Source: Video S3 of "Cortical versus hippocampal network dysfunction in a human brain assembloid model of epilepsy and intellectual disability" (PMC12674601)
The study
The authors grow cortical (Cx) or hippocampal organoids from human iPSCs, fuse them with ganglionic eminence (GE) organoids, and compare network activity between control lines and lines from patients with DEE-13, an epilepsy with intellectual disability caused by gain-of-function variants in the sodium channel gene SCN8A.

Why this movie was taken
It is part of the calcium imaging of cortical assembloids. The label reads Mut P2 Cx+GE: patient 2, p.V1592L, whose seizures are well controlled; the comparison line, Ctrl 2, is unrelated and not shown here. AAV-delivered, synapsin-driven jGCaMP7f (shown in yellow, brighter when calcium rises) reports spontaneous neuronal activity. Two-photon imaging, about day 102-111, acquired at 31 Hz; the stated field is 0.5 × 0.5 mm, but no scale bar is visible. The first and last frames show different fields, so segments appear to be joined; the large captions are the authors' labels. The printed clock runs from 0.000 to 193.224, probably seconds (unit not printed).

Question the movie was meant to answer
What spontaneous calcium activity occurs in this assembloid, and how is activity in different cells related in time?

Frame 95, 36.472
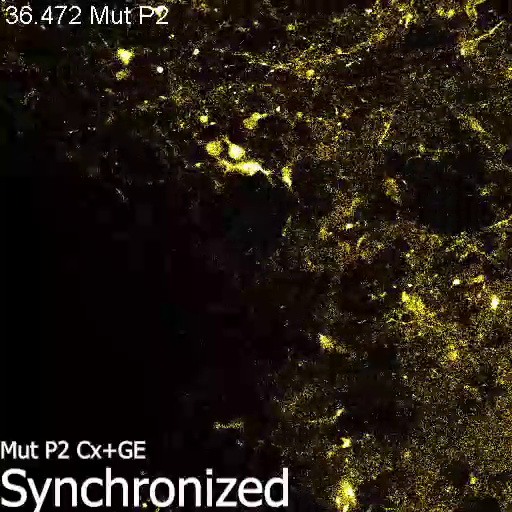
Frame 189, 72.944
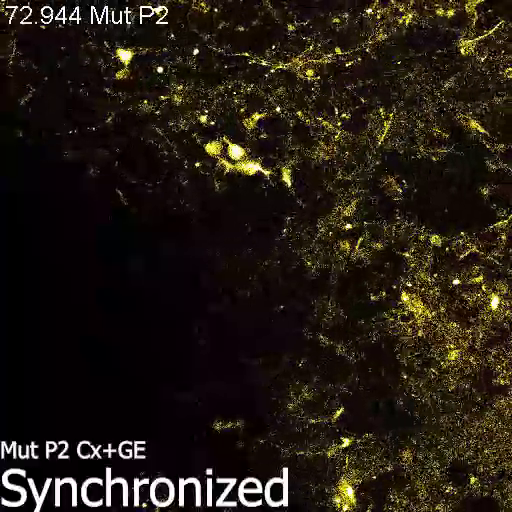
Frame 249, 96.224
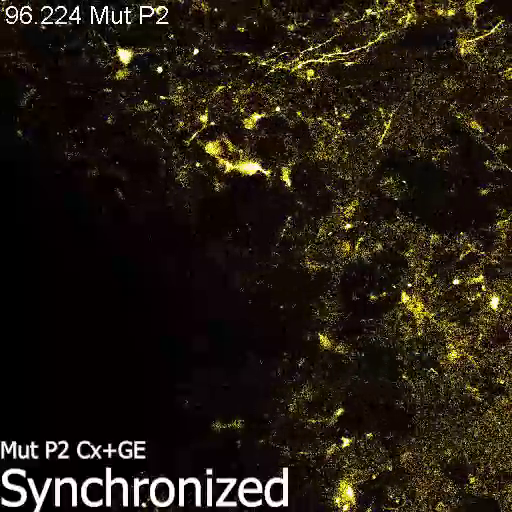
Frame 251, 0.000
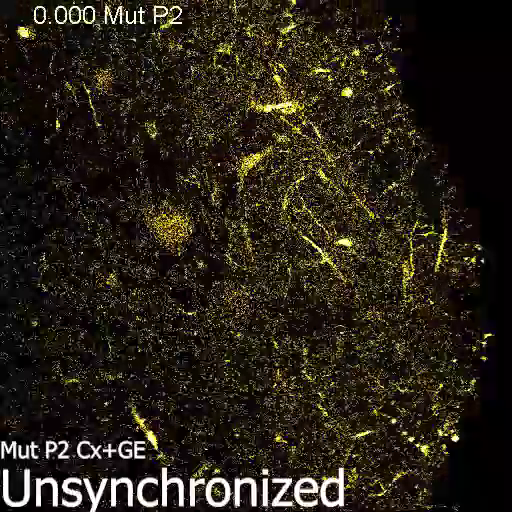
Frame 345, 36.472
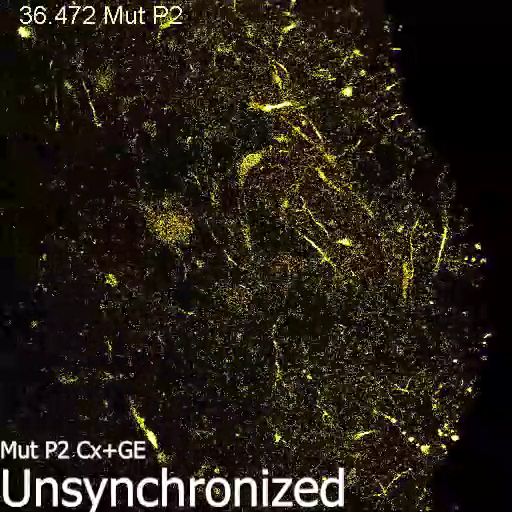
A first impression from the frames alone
A steadily bright soma loses most of its signal as its neighbour bursts and the strongest joint event begins. Seen: the round soma is near the top of the display range from the start to about clock 75. Near 80 the elongated soma, smaller soma, bundle and curved process brighten. By 82 the round soma is visibly less solid, and by 91.6 it is largely gone while the soma on its other side persists. It does not recover by 96. Known: an overfilled GCaMP cell can be unhealthy, and a cell that loses membrane integrity releases potassium, glutamate and ATP, which depolarise neighbours. Inference: the order may be the reverse of the usual reading. Failure of this cell may have triggered the local burst, so the strongest 'synchronized' event could be partly injury-driven. Alternatives are the end of a long calcium plateau, inhibition of that cell, or local displacement of one soma out of the plane. There is only one case, and display saturation may hide when the loss began.

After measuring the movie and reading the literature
A bright neuron goes dark during neighbour's burst
In lab-grown brain tissue carrying an epilepsy mutation, one steadily glowing nerve cell faded within about ten seconds, starting at almost the same moment as the cell touching it burst into activity; which came first and whether the cell died cannot be told, but the wider joint event also happened before and after without this loss.

What cannot be tested comes first: there is no death marker, no depth series and no later image, and only every second frame could be read. Cause and order therefore stay open, and this is one cell in one recording.

The first reader did see something real. A round soma holds a steady, near-maximal signal for 80 s, then fades to a dim remnant over about 10 s and does not return before the segment ends. It is the largest sustained loss in the field, about four times the next. The left soma touching it stays constant and the field does not move, so bleaching, drift and display scaling do not explain it.

The elongated neighbour and its lower process are strongly raised at frame 207. The target as a whole is unchanged then, 5.5 SD down at 209 and 14 SD down at 211; the fitted onset is 0.9 s after 207. But its upper rim has already dimmed at 207 while its lower edge has brightened, perhaps from the neighbour's glow. The fitted lag may thus be too late. Loss and burst begin within one 0.78 s sample; neither is shown to lead.

The proposed reversal, that this cell's failure drove the synchronised event, is not supported. The distant fibre bundle fires three times, peaking at 380, 387 and 388 near frames 41, 211 and 243. Two of the three came without the loss: one with the cell intact, one after it was dark. Only the strong cluster burst is special to this moment (1 of 1), and a local trigger there cannot be excluded.

Steadily bright, silent GCaMP-filled neurons are known and co-occur with death markers in mouse slices (PMC11232372); the laboratory's own protocol warns that diffusely bright cells may be dead or inactive (PMC13054417). Failure of an overloaded cell with or after the burst is my slight preference, about 35%. Against it, no halo of escaped sensor followed the fall, a dim signal remains, and the decay shape does not discriminate. The end of a calcium plateau is nearly as likely (30%): two dimmer structures in Videos S2 and S4 end plateaus with time constants of 2.7 and 5.1 s. Local displacement (25%) fits the edge shift at 207.

In 0 of 5 other movies did I find an equivalent loss; that detector misses dim cells, and neighbours of the lesser losses were not examined. The source text, Figure 2 and the supplement passages read do not mention or identifiably plot this cell; Figure 3, on hippocampal tissue, was not opened. What is left as new is one striking coincidence. The raw 31 Hz data could settle the order.

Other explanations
1. End of a long calcium plateau, perhaps through inhibition recruited by the burst (about 30%). For: 2 other structures, in S2 and S4, show plateaus ending with tau 2.7 and 5.1 s, though they are dimmer and partly neurite-like; residual dim signal; inhibition can end plateaus in mouse CA1 (PMC13192391), though those last about 0.14 s. Against: no plateau onset in view and no change for 80 s. 
2. Local displacement or deformation of this one soma out of the plane (about 25%). For: rim loss on top, gain below and a centroid shift of about 1.4 px, all at f207. Against: field and touching left soma did not move; glow from the burst can mimic the shift; the fall is gradual over 10 s. 
3. First reader's reading, this cell's failure triggered the joint event (about 10%, and only for the local cluster burst). For: rim already changing at f207; the cluster leads the bundle by one sample in this event. Against: cluster is already near peak at f207 when the core's centre is still in range; 2 of 3 bundle events of equal size happened without the loss (peaks 380 at f41 before, 387 at the loss, 388 at f243 after). 
4. Display, bleaching, compression or splice artefact (<1%): gradual, one cell, neighbours stable, cut only at f251.

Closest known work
PMC11232372 (opened, passages), the nearest: neonatal mouse slices; GCaMP-filled neurons are tonically bright, silent in evoked and seizure activity (0 of 39 responded) and co-occur with PI+ cells. Same: a steadily bright, unresponsive cell in a synchronising tissue. Left as new: one collapse timed to a touching neighbour's burst, in human tissue, n = 1, mechanism unknown. 
PMC12034461 (opened, passages): loss of fluorophore signal used as a neuronal death readout. Differs: calcium-insensitive mRuby followed over days. 
PMC13054417 (opened, passages): the assembloid protocol citing this study; diffusely bright cells may be dead/inactive; time averaging and auto contrast. No collapse reported in the passages read. 
PMC13192391 (opened, passages): inhibition ends plateau potentials; same logic as rival 1, but sub-second plateaus in mouse CA1. 
PMC6274492 (abstract only): single-cell laser ablation in cultured networks; deliberate injury.

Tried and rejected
Field drift and focus: two regions registered, <=0.1 px. Hidden earlier loss under saturation: blue-channel trace shows none. Sensor spreading outward: not found. Exponential vs sigmoid decay to separate rupture from calcium clearance: not decisive. Frames 206 and 208: not available. Loose loss detector in other movies: mostly transients and slow declines, replaced by a strict one that misses dimmer plateaus.

